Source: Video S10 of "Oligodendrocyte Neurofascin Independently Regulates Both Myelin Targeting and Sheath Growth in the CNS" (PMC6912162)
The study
The authors use zebrafish, with complementary work in mice, to ask how oligodendrocytes choose targets for myelin and grow their sheaths, and whether the cell adhesion molecule Neurofascin plays a part. The zebrafish mutant nfascb ue56 carries a premature stop codon in neurofascin b.

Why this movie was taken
To follow individual myelin sheaths over time in a living nfascb ue56 mutant, for comparison with wild type. It is a single-panel greyscale confocal time-lapse of the spinal cord of an anaesthetised fish, lateral view, anterior left, dorsal up. Grey signal is membrane-targeted EGFP in myelinating oligodendrocytes: the main text gives the reporter as Tg(mbp:EGFP-CAAX), imaged from 3.5 days post-fertilization, but the video title gives Tg(sox10:KalTA4, UAS:mEGFP). The printed clock runs from 00:00 to 11:50, read as hours:minutes, about 10 min per frame. No scale bar is visible in the frames provided.

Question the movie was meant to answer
How, if at all, do the length and position of individual labelled sheaths change over about 12 h in this mutant?

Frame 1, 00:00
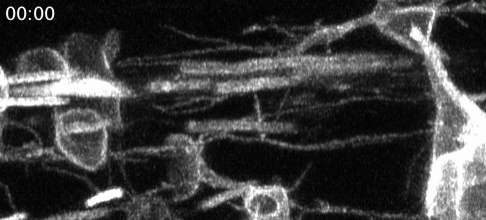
Oligodendrocytes in this living spinal cord are building myelin. Each cell sends out several processes, tests possible targets, then wraps axons with membrane that also spreads lengthwise to form discrete sheaths. Neurofascin b is a membrane adhesion molecule. In other work, glial Neurofascin at the sheath edge binds axonal Contactin and Caspr, and the paper reports that its loss impairs sheath extension and misdirects myelin onto cell bodies. This mutant tests how sheaths behave when that adhesion is missing.

Myelination is already under way. Membrane-targeted EGFP marks several sheaths running along the anterior–posterior axis, some with paired bright edges and a dimmer core, as expected for membrane around an axon. Some end visibly within the field, including a short ventral segment, so their tips can be followed. Finer processes without sheath-like thickness are probably exploratory or connecting branches.

Toward the anterior, membrane outlines a large rounded profile beneath the brightest sheaths, with a band across it; dimmer domes lie above. These are probably neuronal cell bodies wrapped by myelin, though labelled somata are possible, and the band may be a sheath at another depth. The large bright cell posteriorly is a labelled soma or somata with thick processes. One frame cannot show whether any sheath is growing, stable or retracting.

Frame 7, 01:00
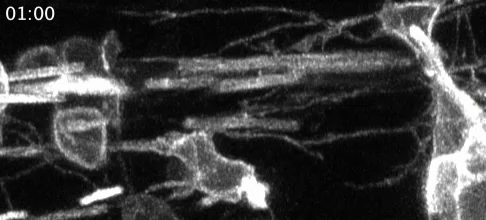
A labelled ventral cell hauls its body forward along its own leading process, while the established sheaths beside it stay put. At first its rounded soma sits behind a process reaching anterodorsally; from about 00:20 the soma elongates, then moves into that process, advancing about one cell-body length by 01:00 to lie against a rounded profile. Its posterior process shortens in step, and membrane gathers in a very bright mass at the rear. Actomyosin contraction at the back probably drives this translocation, though the mass could also be debris. Such movement suits an oligodendrocyte precursor, which would favour the sox10 reporter over mbp.

Fine processes remodel within tens of minutes: the posterior cell extends a long one dorsally, while other branches vanish. The short sheath above the moving soma keeps both ends, as do the thicker dorsal sheaths. Only the small bright ventral segment may lengthen slightly anteriorly. The outlined anterior profile persists, so that membrane is not transient contact.

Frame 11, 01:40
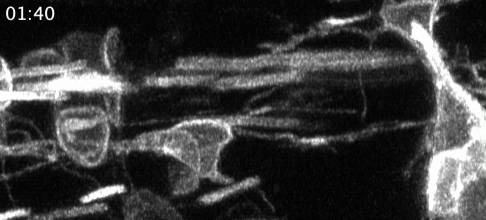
The migrating ventral cell pulls in most of its rear but stays anchored by a small posteroventral foot. Between 01:00 and 01:30 its posteroventral bulge shrinks, and the body draws up against the short sheath above it while the anterior process broadens. The very bright rear mass is smaller by 01:10 and gone by 01:20; because it tapers and disappears with the retracting rear, it was more likely gathered trailing membrane than debris, though shedding is possible. The withdrawal exposes a short, slanted ventral sheath. Part of it was already visible beneath the cell, so it was probably uncovered rather than newly made.

The posterior cell prunes its arbor: its long dorsal process shortens steadily from its anterior tip until 01:30, when membrane bunches into a spiky cluster that becomes a thicker branch by 01:40. Its curved ventral process also withdraws. Probably these branches lacked stabilising axonal contact.

The main dorsal sheaths keep their visible ends, and the small bright ventral segment shows no continued growth, so the earlier hint of lengthening is unsupported.

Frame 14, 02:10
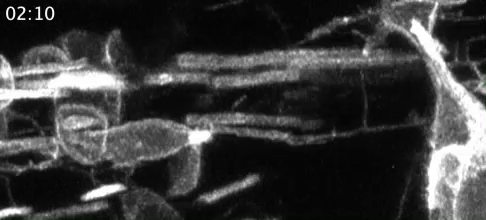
The ventral cell makes a second migratory stride. Through 01:50 its anterior process fills while its posteroventral foot stays attached. The foot then releases, and by 02:00 the body is a smooth spindle reaching the rounded anterior profile, overlapping it by 02:10. Trailing membrane gathers into a spiky, then compact bright mass. This repeat of the first stride favours folded rear membrane over debris; actomyosin contraction after adhesion release probably drives it. The cell leaves behind a dim, stationary profile around which it had been bent. Its outline shows through the cell at 01:40–01:50, so it is a separate structure, probably membrane on another cell's body.

The posterior cell's dorsal branch retracts from its anterior end and thins. A fine vertical process lengthens ventrally to meet the long thin process that spans the gap between the migrating cell's rear and the posterior cell, although a crossing at different depths would look similar. Which cell owns that thin process is not yet clear.

The main dorsal sheaths hold position and length. The short sheath's anterior end is now clearer because the soma has moved off it, not because it grew.

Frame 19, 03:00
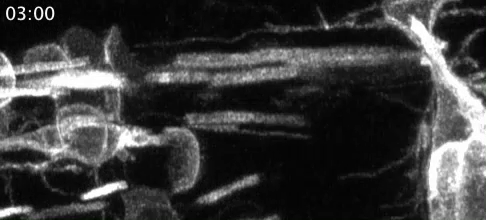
The migrating cell pauses, then makes its fastest move yet. From 02:10 to 02:50 its soma stays a spindle beside the wrapped anterior profile while the bright rear membrane spreads backward, shrinks and leaves a smooth, tapered tail. By 03:00 the tail has pulled free and the body has advanced under that profile, trailing bright, ragged membrane. Tension probably built until the rear adhesion released. The domed profile left behind stays put, supporting a separate cell.

The long thin process loses its link to the posterior cell by 02:20, and its tip withdraws anteriorly, then briefly re-extends. Because it retracts toward the migrating cell and the short sheath, it probably belonged to one of them.

The posterior cell retracts its stubby dorsal branch, then from 02:40 sends a slender process anteriorly, reaching the dorsal sheaths' anterior ends by 03:00; a ventral one appears at 02:50. It is still sampling targets, while the established sheaths keep their lengths and positions.

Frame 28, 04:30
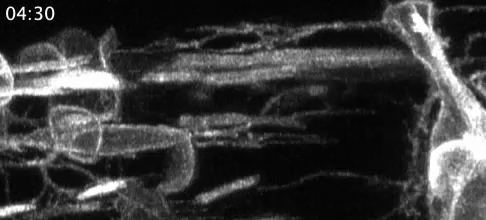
The migrating cell makes no further net advance: it re-spreads toward its rear and stays elongated. By 03:20 its ragged trailing membrane has smoothed out, and by 03:30 a full-width spindle runs from the wrapped anterior profile back to the dome. The two look continuous where they meet, but the dome keeps the place and outline it had while the cell was away from it, so this is most likely contact or overlap in depth between separate structures. Probably stored membrane unfolds as contractility relaxes, so earlier strides may be partly reversible.

Exploration intensifies. The posterior cell's dorsal process pulls back sharply by 03:10, partly re-extends by 03:20 and passes its earlier reach by 03:40, then branches into roughly parallel strands above the dorsal sheaths, perhaps following axons. Around the short sheath, fine branches appear, reach far posteriorly by 04:00 and mostly retract by 04:10, leaving aligned strands. The posterior cell then sends a ventral process almost to the slanted sheath between 04:20 and 04:30.

The dorsal and ventral sheaths hold length and position; the short sheath's posterior part looks thinner and ragged, but overlapping branches obscure its end.

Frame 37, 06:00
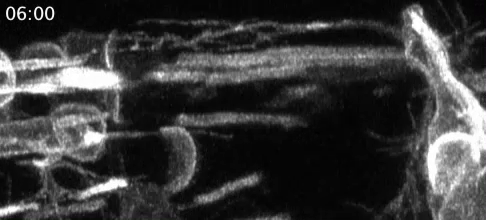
The migrating cell makes another abrupt stride, after holding its spindle shape until at least 05:40. Its rear tapers at 05:50, and by 06:00 its body has moved anteriorly beneath the wrapped profile, leaving very bright membrane at its rear and a taut thread trailing back past the dome. The slow hold followed by rapid release again suits rear adhesions giving way under actomyosin tension. The dome stays behind as a crescent with a smooth convex outer face, open toward a dark, cell-sized space. It is therefore probably membrane capping an unlabelled cell body.

Before leaving, the cell gathers its rear branches into a bright cluster at 04:40, sends out a long process by 05:00, and branches it by 05:20. Most of this arbor is gone at 06:00.

The short sheath emerges intact; its earlier raggedness came from overlapping branches. Its posterior end is where it was, and its anterior tip lies slightly further forward. The posterior cell withdraws its ventral process and keeps rearranging its dorsal strands, while the other established sheaths show no clear change in length or position.

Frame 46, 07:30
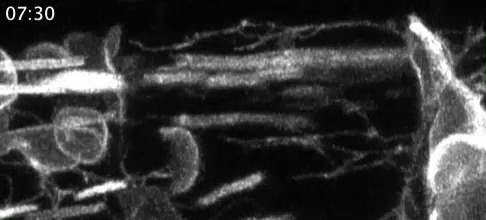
The short sheath is growing. Both its ends advance along the axon between 06:00 and 07:30, adding roughly a tenth to its length, while the slanted sheath and the lower dorsal sheaths change little. Growth at both tips fits sheath membrane spreading lengthwise, so elongation is not abolished in this mutant.

The migrating cell completes its stride, rounds up and then spreads again. Its trailing thread is gone by 06:20. By 06:30 the body is compact, anteroventral to the wrapped profile, with bright membrane gathered at both ends; by 07:00 most of this has dispersed into a smooth outline, and by 07:30 the front tapers while the body still overlaps the profile. Probably contraction folds surplus membrane, which unfolds as new adhesions form.

The posterior cell shifts its search ventrally. It sends out a long thin process by 06:20, then builds a branched arbor; one branch reaches the slanted sheath's posterior end at 07:20 but has pulled back by 07:30. This looks like sampling without stable attachment. Meanwhile its dorsal strands thin out.

The narrow gap along the lower dorsal sheath has been there since the start, so it is probably a border between two neighbouring sheaths and not a retraction.

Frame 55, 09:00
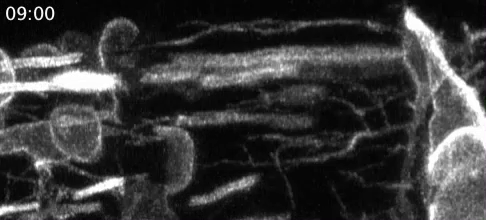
Membrane now extends over a rounded, unlabelled space just dorsal to the brightest sheath's posterior end, the clearest new contact so far. A narrow crescent through 08:40 becomes a hooked cap within ten minutes, by 08:50, and is broad by 09:00, still open on its posterior side. The membrane is probably spreading over a neuronal cell body, the mistargeting the paper links to Neurofascin loss, although an expanding process tip could look similar. The fine vertical process running ventrally from this region loses its lower part by about 08:00.

The short sheath keeps lengthening at its posterior end, which is now clearly further back than at 07:30; fine branches blur its anterior end. The slanted sheath and the lower dorsal pair keep their lengths, with the gap between the pair unchanged.

The migrating cell contracts briefly. Bright membrane within the overlapped profile at 07:40 moves to the profile's anterior edge by 07:50, then disperses by 08:00 as the body spreads back over the profile, so little ground is gained. Thin processes near its rear appear from about 08:10, running toward the crescent left behind.

The posterior cell's ventral arbor branches further; one strand thickens, and by 09:00 long branches run anteriorly and ventrally. Its dorsal strands shorten, then re-extend.

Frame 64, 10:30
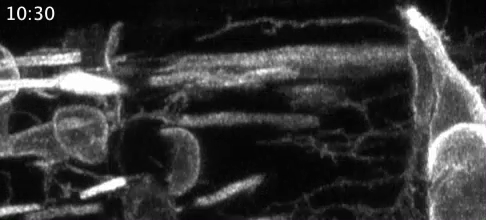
The capping of the dorsal space fails: membrane retracts instead of closing. The cap stays broad until about 09:40, narrows from 09:50 and is a thin sliver by 10:30, close to the crescent it grew from. So mistargeted membrane, if this is a neuronal cell body, can be withdrawn within an hour, perhaps because adhesion there is too weak to hold it. Correction of this kind is not special to the mutant: in wild-type zebrafish, 11 of 13 wrapped cell bodies followed from 4 days were unwrapped by 8 days (PMC5912901).

The posterior cell gives up its long ventral branches, which shorten from 09:20 and become a short, spiky tangle by 10:30, while new branches grow anteriorly from lower down after 09:40. Its dorsal strand's tip pulls back after 09:30.

The migrating cell barely advances, though its body narrows. Fine branches near the short sheath's anterior end keep remodelling, and by 10:30 one arcs along the dorsal edge of the dark space beside the crescent, as a process would if it ran around a rounded cell body.

The short sheath's growth levels off near 10:00. The slanted and small bright sheaths keep their lengths; both shift slightly posteriorly as a whole, indicating tissue drift rather than growth.

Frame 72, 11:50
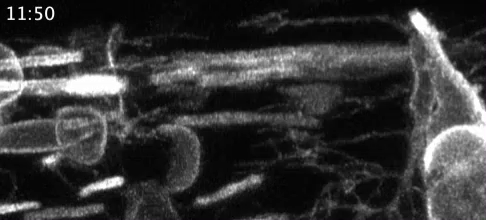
The migrating cell makes one last contractile cycle. Its rounded rear, still overlapping the wrapped profile at 10:40, has pulled forward by 10:50 into a blunt body with a very bright membrane mass behind it. The mass persists through 11:20, shrinks at 11:30 and is gone by 11:40, leaving a smooth spindle and a thin tail across the profile. Its ventral rear branches shrink toward a small bright knot. Fast contraction and slower unfolding again suggest that membrane is folded and reused.

The posterior cell keeps sampling: its ventral branches extend, shorten and form a dense network by 11:50, while its dorsal strand withdraws further. The failed cap stays a sliver. The thin arc lifts away from the dark space, so it was a passing process; the crescent itself persists unchanged. A diffuse patch of membrane between the lower dorsal and short sheaths has slowly brightened, roughly doubling since about 03:00. It could be spreading over a deeper cell body, or be a sheath drifting into focus.

Across nearly 12 h, the short sheath has lengthened by about a third and then stopped, while the slanted and small bright sheaths end near their starting lengths. Sheath growth without Neurofascin b is therefore possible but limited here; judging impairment needs wild-type sheaths of similar age.

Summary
Oligodendrocyte-lineage cells extend processes, test axons and cell bodies, and either withdraw or wrap membrane into a sheath. In this neurofascin b mutant, sheaths are already present at 00:00, and I saw no new one form convincingly over the movie. One existing sheath, the short one, grows.

A ventral cell, probably a precursor, migrates anteriorly in strides (about 00:20–02:00, 02:50–03:00 and 05:40–06:30), then barely advances. It contracts again briefly at 07:40–07:50 and near 10:50. Membrane gathers brightly at its rear during contractions and then smooths out, probably through actomyosin tension, adhesion release and unfolding.

The posterior cell searches throughout, dorsally at first (branched strands by 04:30) and then ventrally from about 06:20. It ends with a dense network at 11:50 but no clear sheath.

Membrane caps a rounded dorsal space from 08:50 and is a sliver again by 10:30. The outlined anterior profile, probably a wrapped neuronal cell body, persists throughout, as does the ventral crescent that the migrating cell leaves behind. Most sheaths change far less than the cells and processes around them.

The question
Position: no labelled sheath relocates. The slanted, small bright and dorsal sheaths shift only slightly, mostly as whole units, so this is drift.

Length: the short sheath lengthens by about a third. Little of this is visible by 02:10; most of the posterior gain comes between about 06:00 and 09:00, and growth stops near 10:00. The posterior end contributes more and is the clearer measurement, because fine branches blur the anterior end. The slanted sheath stays within about a tenth of its starting length, and the small bright one fluctuates but ends near where it began. No established sheath clearly retracts. Some ends are hidden, including the posterior end of the upper dorsal sheath behind the posterior cell.

For comparison, in the study's companion movie of the same length, presumably the wild type, one isolated sheath nearly doubles. That direction fits impaired extension without Neurofascin b, but one sheath against a few, of unknown ages, cannot establish it.

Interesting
1. The short sheath grows while neighbours do not. Extension may depend on sheath age, on the axon, or on residual adhesion by other molecules. I am confident of the posterior growth, less of its cause. Test by following sheaths from their formation in mutants and wild type, with axons labelled.

2. The ventral cell moves in strides with cyclic rear membrane gathering (01:00, 02:10, 06:00, 11:00). This could mean tension-driven release with membrane reuse. I am confident of the cycle but not of the mechanism. Test with actin and myosin reporters, blebbistatin, and a precursor marker such as olig1 to confirm identity.

3. The dorsal cap advances by 08:50 and withdraws by 10:30, while the outlined anterior profile stays wrapped. Cell-body wrapping may pass through a reversible stage before stabilising; wild-type fish also remove most wrapped cell bodies over days (PMC5912901). I am moderately sure of the withdrawal, less sure that the target is a neuron. Test by labelling neurons in a second colour and comparing cap lifetimes in mutants and wild type.

4. The posterior cell explores for nearly 12 h without an evident new sheath. It may lack suitable targets, fail to stabilise contacts, or be past its sheath-forming period, which other zebrafish work found lasts only hours. My confidence in any one cause is low. Test by single-cell labelling from differentiation onward, with labelled axons, and by restoring Neurofascin b in that cell.

